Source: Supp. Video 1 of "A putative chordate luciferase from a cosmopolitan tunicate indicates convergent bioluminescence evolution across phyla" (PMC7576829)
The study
The authors investigate the biochemical basis of bioluminescence in pyrosomes, which are colonial, free-floating tunicates made of many small individuals (zooids), and its evolutionary context.

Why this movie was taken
To document light production by living, wild-caught Pyrosoma atlanticum collected off Brazil. Soon after collection (less than 15 min for Supp. Video 1) animals were brought into a dark aquarium room and stimulated, by hand or, in other recordings, with a strobe flash. A Sony A7s II camera was used. No dye, label or transgene is involved. The view is a single panel, almost black at the start and end. No clock or scale bar is visible in the frames supplied; a colony pictured in the paper is about 155 mm by 40 mm. Real timing and playback speed are not stated, and there may be cuts between clips.

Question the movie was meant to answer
Where on the animal does light appear after stimulation, and how does it change over time?

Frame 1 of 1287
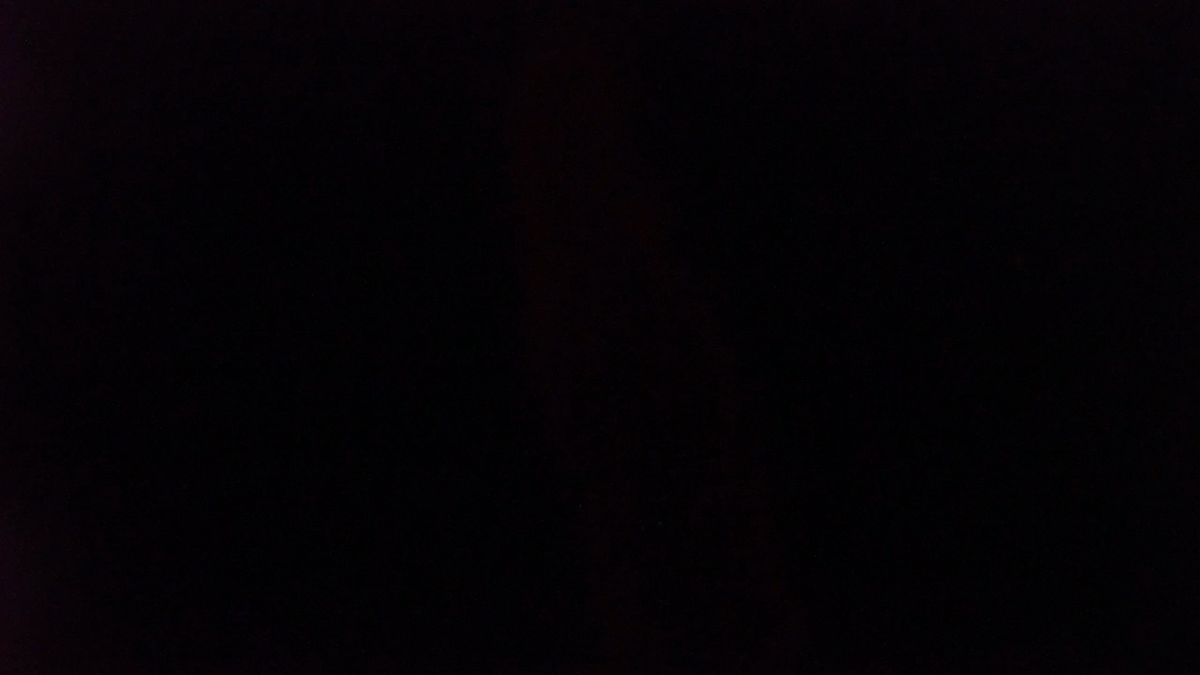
A pyrosome colony is a hollow, gelatinous tube, closed at one end, whose wall holds many zooids in a shared tunic. Each zooid draws seawater in through an outward-facing oral siphon, filters it across its branchial basket and expels it into the central cavity, so the combined outflow propels the colony. In anatomical studies, each zooid carries a pair of light organs beside the entrance to the basket, near the oral siphon. Whether luminous bacteria or an animal luciferase makes the light is debated; in earlier work zooids differed in how fast they answered light, and more were recruited as the glow grew [PMC9723572]. No nerves are thought to link neighbouring zooids, so a glow may spread optically. The colony here was almost certainly stimulated by hand, so the recording tests whether light begins locally, spreads, and how long it lasts. It cannot identify the chemistry.

Nearly all light organs are silent, or emitting below the camera's sensitivity. One very faint pair of points in the lower wall is only just detectable, so the response may already be starting. The faint elongated body tapers to a smooth, rounded end, as the closed end of a pyrosome does, so it is probably the colony in dim working light.

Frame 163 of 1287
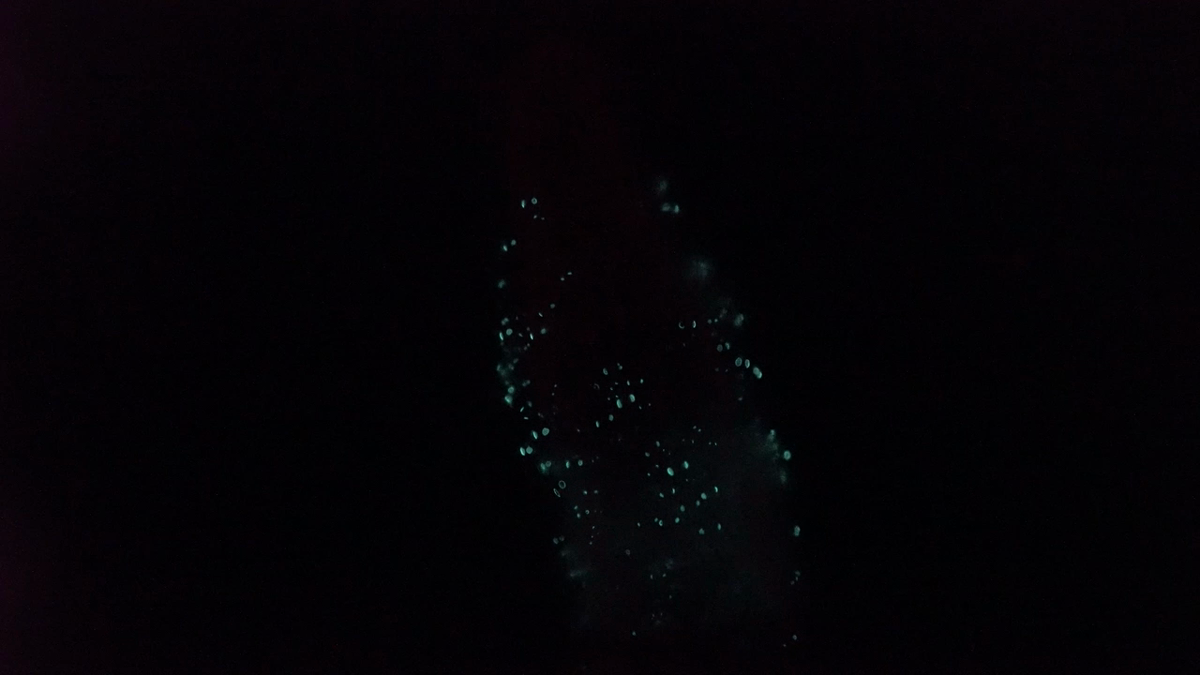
The zooids are switching on their light organs one after another, so the colony's glow is built from many separate sources. The first dim points appeared as scattered clusters in the lower-middle body wall and along one flank. These persisted and brightened while more organs lit around and between them, then farther along both flanks and toward the lower end. Organs farther from the first cluster tended to light later in both directions, though early and late ones are intermingled, so this is a loose outward spread and not a sharp front. Many points lie in close twos, fitting the paired organs of each zooid. Some begin as dim rings and later look fuller, perhaps because the organ's rim lights before its centre, although defocus could mimic this.

This staggered recruitment fits light-triggered relay between zooids, but handling that reached different areas, or differing zooid thresholds, could produce it too. Early organs stay lit, so the response is a sustained glow rather than a brief flash. The diffuse haze is probably light from deeper zooids scattering through the tunic. The lights line both sides just outside the faint tapered form, so that form is the colony's own body; its rounded end is still almost unlit.

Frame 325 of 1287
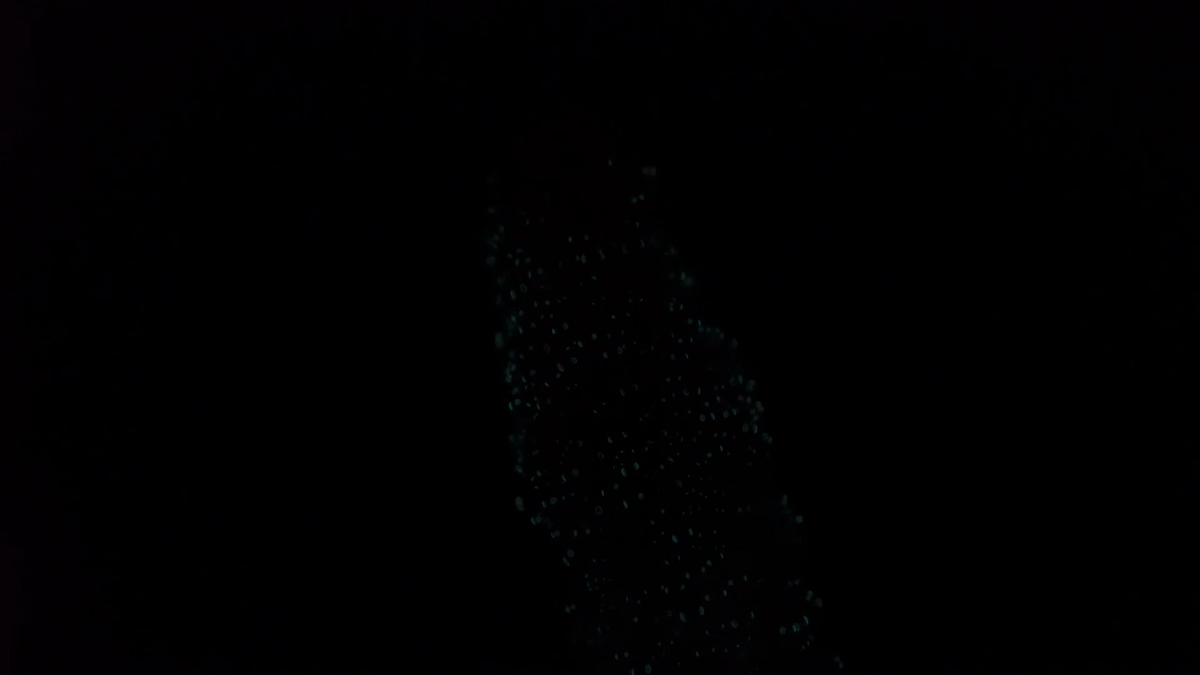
The zooids have recruited nearly the whole visible wall into the glow. After a short near-pause, dim organs appeared in the dark upper wall and between organs already lit. They then filled in quickly, until closely spaced light organs covered the wall, and recruitment slowed. Early organs stayed lit meanwhile, so the colony brightened mainly by adding emitters. This slow start, rapid filling and levelling off would suit zooids triggering one another by light, with the plateau coming as few silent neighbours remain. However, no clean travelling front is visible, and a shared stimulus with differing zooid delays remains possible.

Several newly lit organs are again faint rings beside sharper, fuller ones, which makes general defocus a weaker explanation for the rings.

The final dimming is probably a video fade: early and late organs darken together in place, as does the background. It therefore gives no reliable measure of how long the luminescence lasts.

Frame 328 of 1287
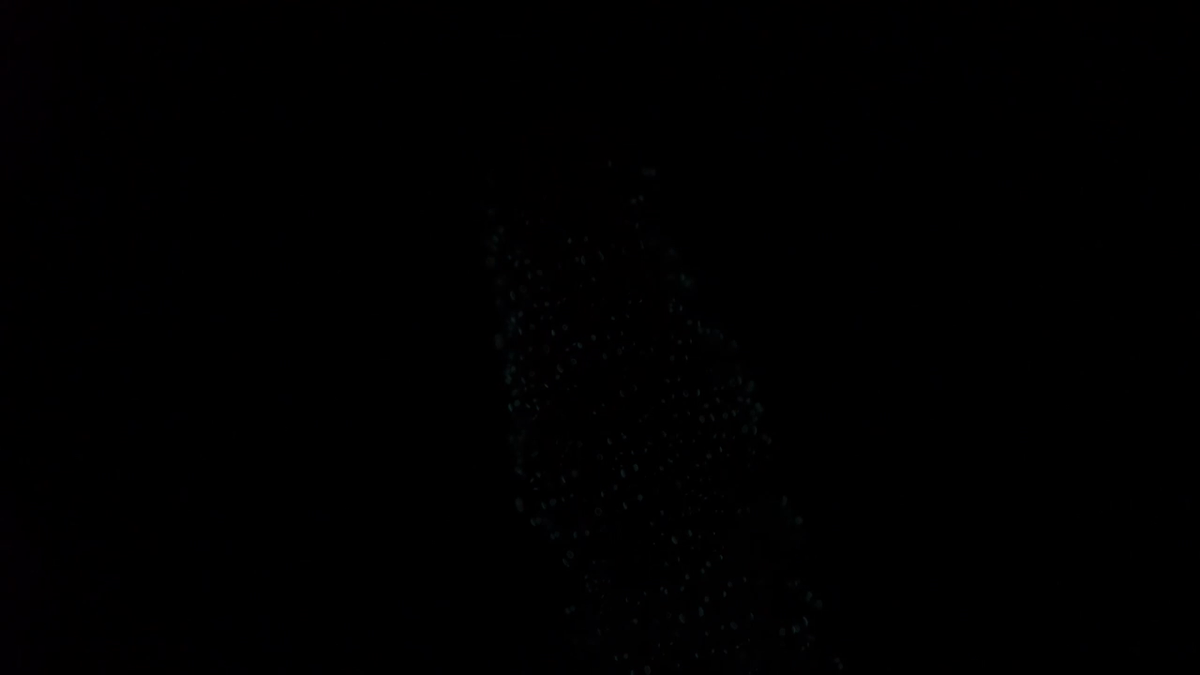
The zooids show no visible change in their luminous state: the same light organs still dot the wall and both flanks in the same arrangement, with none newly lit and no patch going dark ahead of the rest. All have simply lost most of their brightness together within three frames, including early and late recruits, sharp points and faint rings.

This strengthens the reading of an editing fade. These zooids lit up at staggered times, and no nerves are known to link neighbours, so a real shutdown would probably be patchy too, with organs dropping out according to when each was triggered and how fast its own light reaction ran down. A colony-wide, simultaneous shutdown cannot be strictly excluded, but nothing here calls for one. The clip therefore probably ends with the colony still glowing, so it shows recruitment and a sustained glow but not the decay of the response.

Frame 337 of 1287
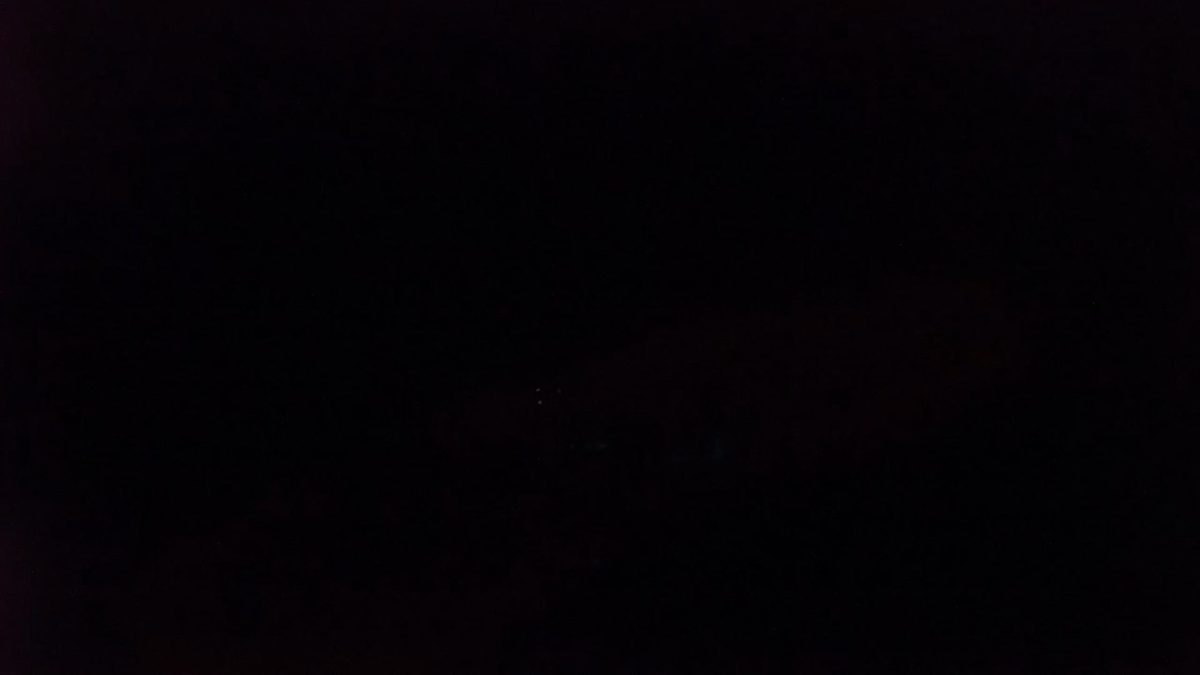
A colony now has only a few light organs lit: three sharp points close together and two dim, diffuse patches a short distance away, with the rest dark. Nine frames earlier organs shone across the whole wall, and none of that arrangement remains, so this is almost certainly a new clip, of another colony or a new stimulation, rather than the same glow decaying.

Three neighbouring points need at least two zooids, if each carries one pair of organs. The patches are probably organs deeper in the wall or facing away, their light scattered by the tunic. This resembles the sparse, clustered start of the first response, which suggests that light again begins locally. The surroundings are already at full brightness, so the clip opens by a straight cut and no fade-in is hiding stronger organs.

The lights lie along a faint elongated form that ends in a smooth, rounded tip, like the tapered body in the first clip. It is therefore probably the colony, with the first lit zooids some way back from its closed end. What touched them is not visible, and no spread can be judged yet.

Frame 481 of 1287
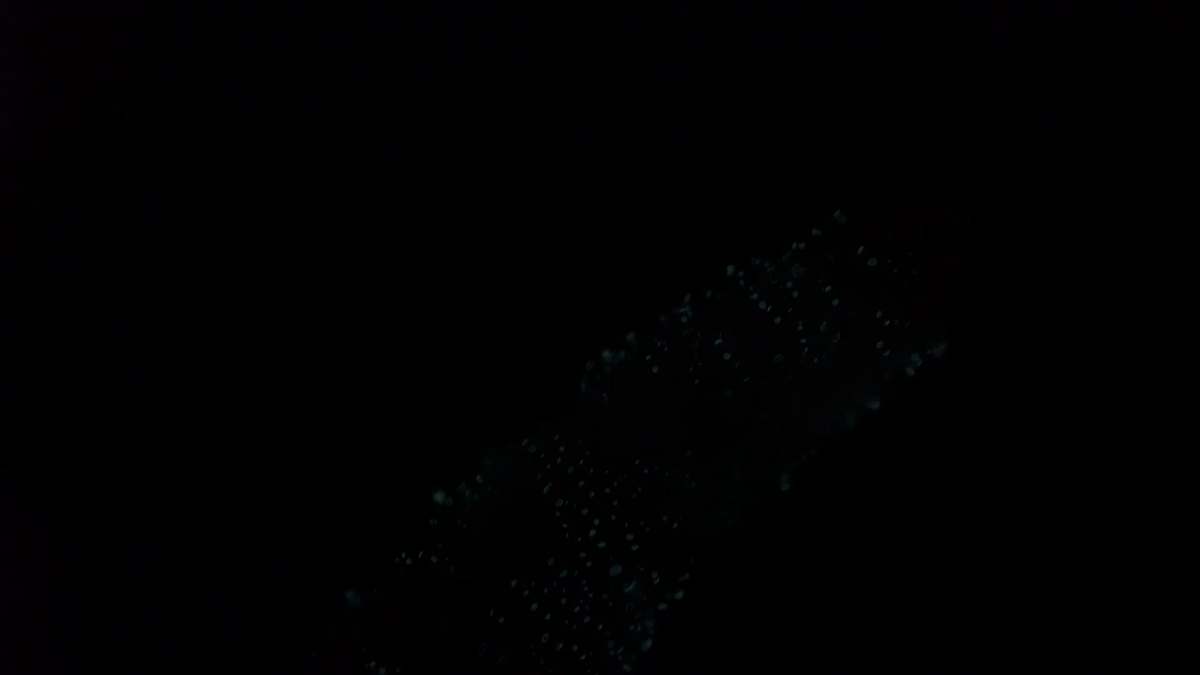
The zooids are again being recruited by stages, but this time from two separated regions of the wall. The first three organs stay lit while others appear below them; a second group emerges near the rounded, tapered end and its flank before the wall between them lights. Both groups then fill in rapidly, and recruitment slows as more flank organs join. Light relay could act within each group, but a single contact-spreading wave fits poorly: handling at two sites, optical triggering at a distance, or low-threshold zooids could start the second focus.

A band between the groups shows haze but few distinct organs. The haze fills the wall from flank to flank without a break, so nothing opaque seems to cover it; its zooids are probably mostly silent, with light from lit organs around or behind them scattering through. Rings beside fuller spots recur, again fitting a bright rim.

The final dimming affects both groups and the background in place, so is probably another fade. The diffuse patches noted earlier cannot be traced into lasting organs, so my deep-organ reading is doubtful.

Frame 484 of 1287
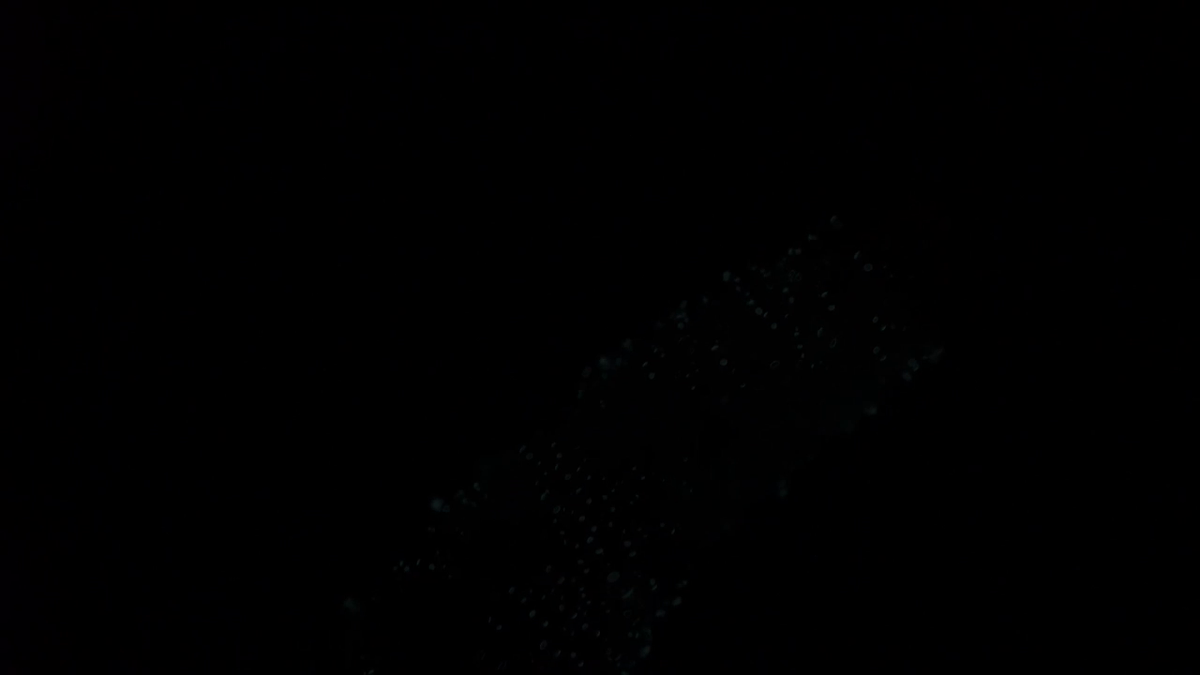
The zooids show no visible change in their luminous state. The same light organs still mark both groups and the flanks, keeping their spacing while everything dims together within three frames; no new organs join, and neither group fails before the other. Because the two groups lit at different times, a real shutdown would more likely have been uneven, so this further supports an editing fade, as at the end of the first clip. The clip again shows recruitment and sustained glow, but not how the light reaction runs down.

The band between the groups still has few distinct organs, yet faint haze and a few flank organs continue alongside it. The colony wall therefore runs through here, probably with mostly silent zooids. Rings persist beside fuller organs, but three frames are too few to show whether they would have filled in.

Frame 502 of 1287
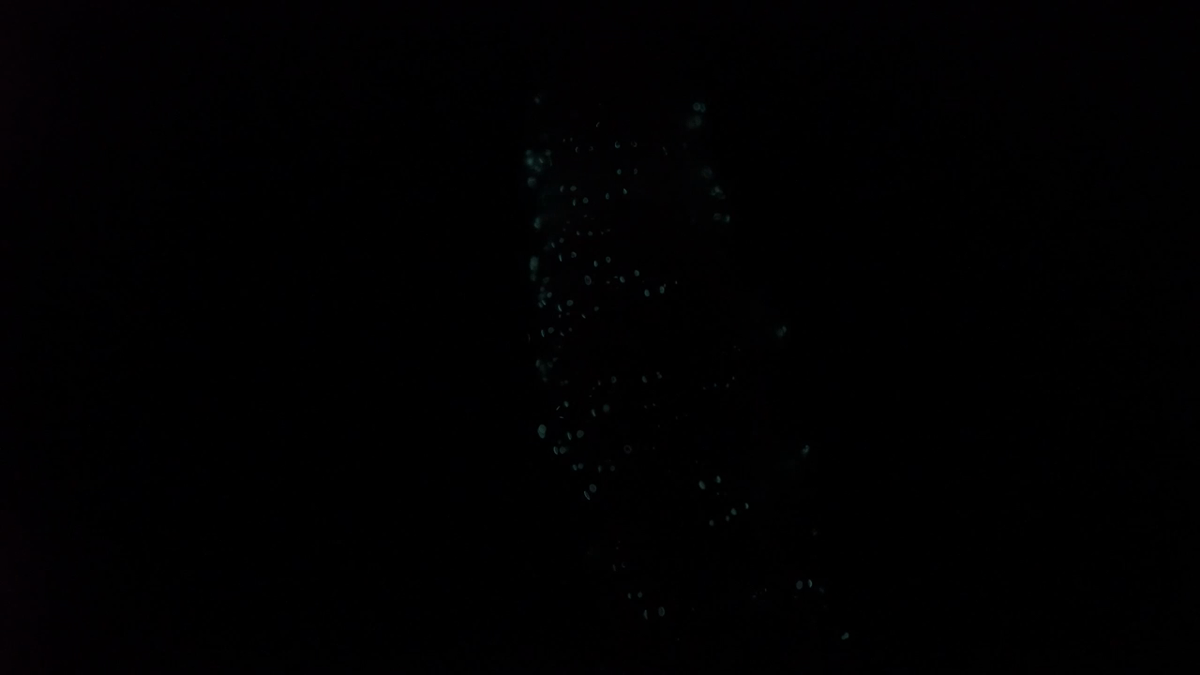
The zooids are already glowing in many places as a third clip opens, so the start of this response is not shown. The individual light organs fit the pattern of the first clip, turned by a few degrees and slightly shifted, so this is the same colony in a later or earlier response; the order of filming is unknown. Recruitment is uneven. Lit organs crowd one flank and the neighbouring wall, while the opposite flank and the lower wall carry only scattered pairs. Most of the wall lit in the first clip, so zooids in the dark areas are able to emit and are probably unexcited or too weak to show here, especially as the clip is still fading in. The pattern cannot locate the stimulus.

Close twos recur over much of the wall, strengthening the reading of one organ pair per zooid. The organs range from round rings to ovals and thin slivers, as expected if each is a flattened body seen at different angles with a brighter rim. Some ring-like forms may therefore reflect organ shape and orientation, rather than only an early stage of lighting.

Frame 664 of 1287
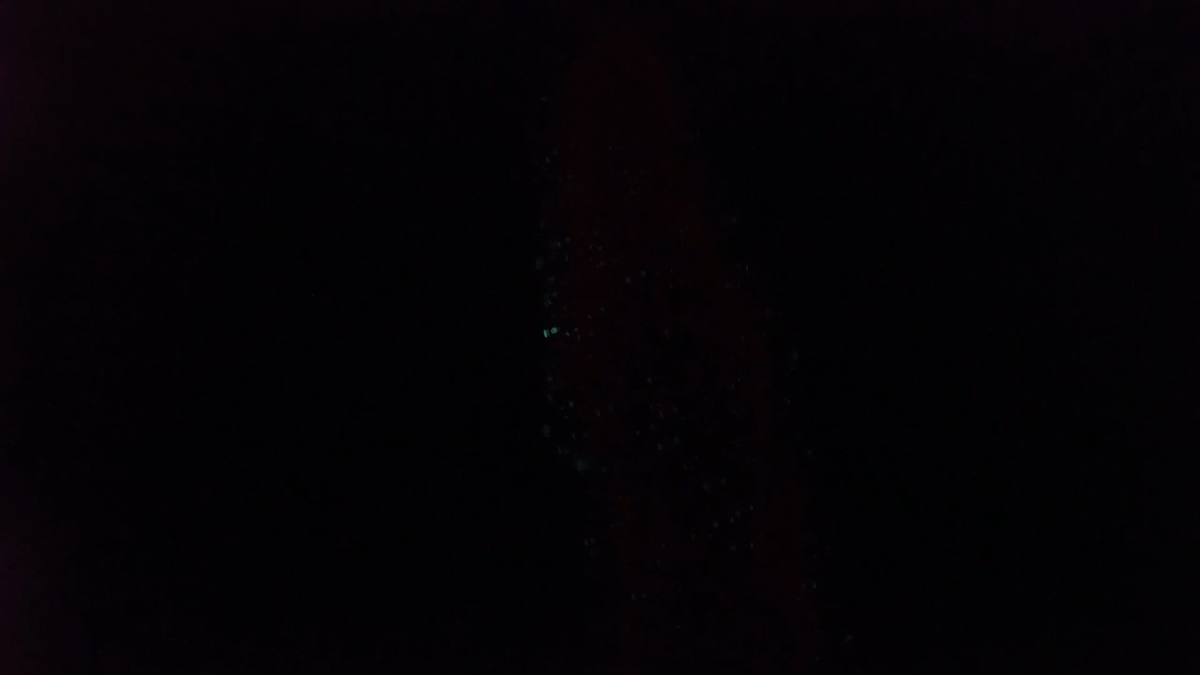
The zooids have shut down most of their light organs, and many are now dimly lighting again. The uneven pattern at the clip's start persisted while every organ brightened together, so that rise was probably an editing fade-in and the patchiness was real. The colony then darkened over roughly 100 frames: organs near the tapered end generally failed first, those at the lower end soon after, and those along the middle of the crowded flank last, until one close pair shone almost alone. This dropout is unlike the earlier uniform fades, and is the first convincing physiological decay here. Zooids probably stop at different times because they were triggered at different times, or differ in excitation or in how fast their light reaction runs down.

That pair, probably one zooid's, has itself begun to dim as faint points return along both flanks and the wall. Such scattered relighting suggests a new stimulus or light-triggered response, and shows the zooids were not all exhausted. About ten frames before the first points return, the body becomes clearly brighter while the lit pair does not, so more stray light is probably falling on the colony. That change, or whatever the handler did then, is a possible trigger, but none is seen.

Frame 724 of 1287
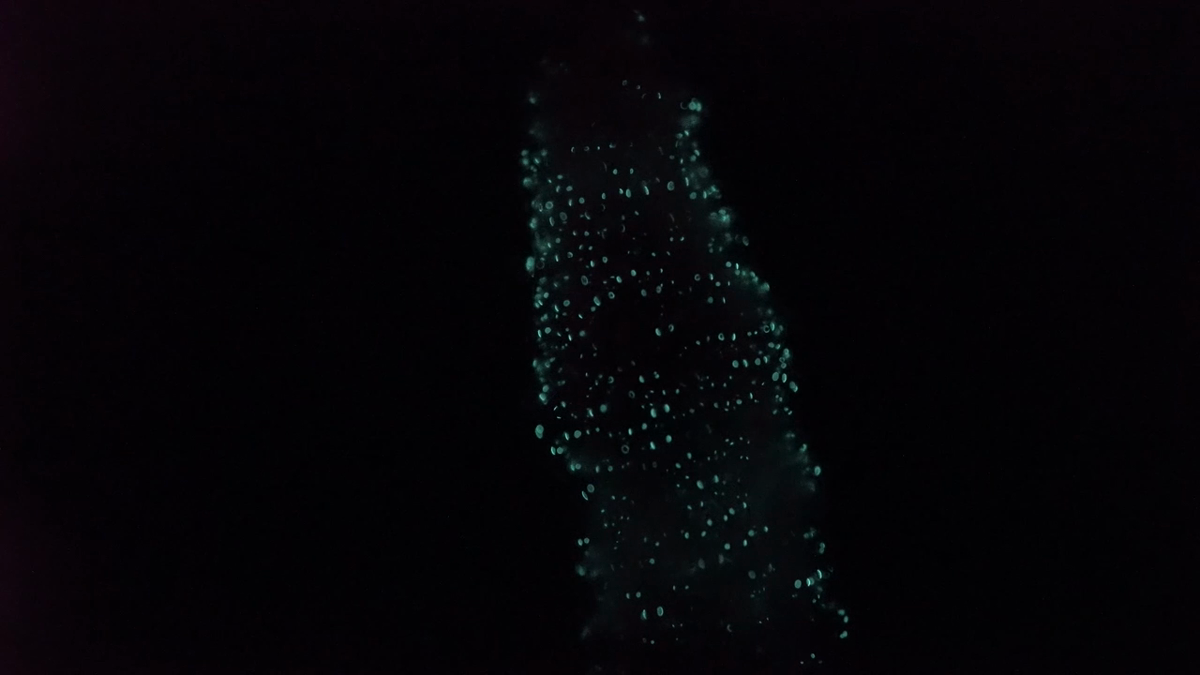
The zooids have relit almost the whole visible wall in one fast, near-colony-wide response. Within about 20 frames, organs on both flanks and throughout the wall brighten together, with nearly the same typical onset from the tapered end to the lower end. Further organs then join more slowly, mainly along the upper wall, the flank opposite the crowded one, and last near the upper tip. The surviving pair keeps dimming to under half its brightness while its neighbours come on, then brightens again. This rules out a fade-in and suggests that the pair's zooid, too, was triggered anew.

No focus or travelling front appears, unlike the local starts of the first two clips. A stimulus reaching many zooids at once is therefore more likely than slow contact spread. As the animals were almost certainly stimulated by hand, movement of the whole colony is one candidate and the recent rise in stray light another; rapid light relay could also contribute, especially to the late recruits. The trigger remains unseen.

The response now covers more of the wall than at the clip's opening, and almost every organ seen to go dark is lit again. The earlier darkening therefore reflected excitation ending, not exhaustion of the light-producing chemistry. A central patch stays sparse, perhaps silent or obscured zooids. Some organs remain rings while brightening, supporting shape and orientation over an early lighting stage.

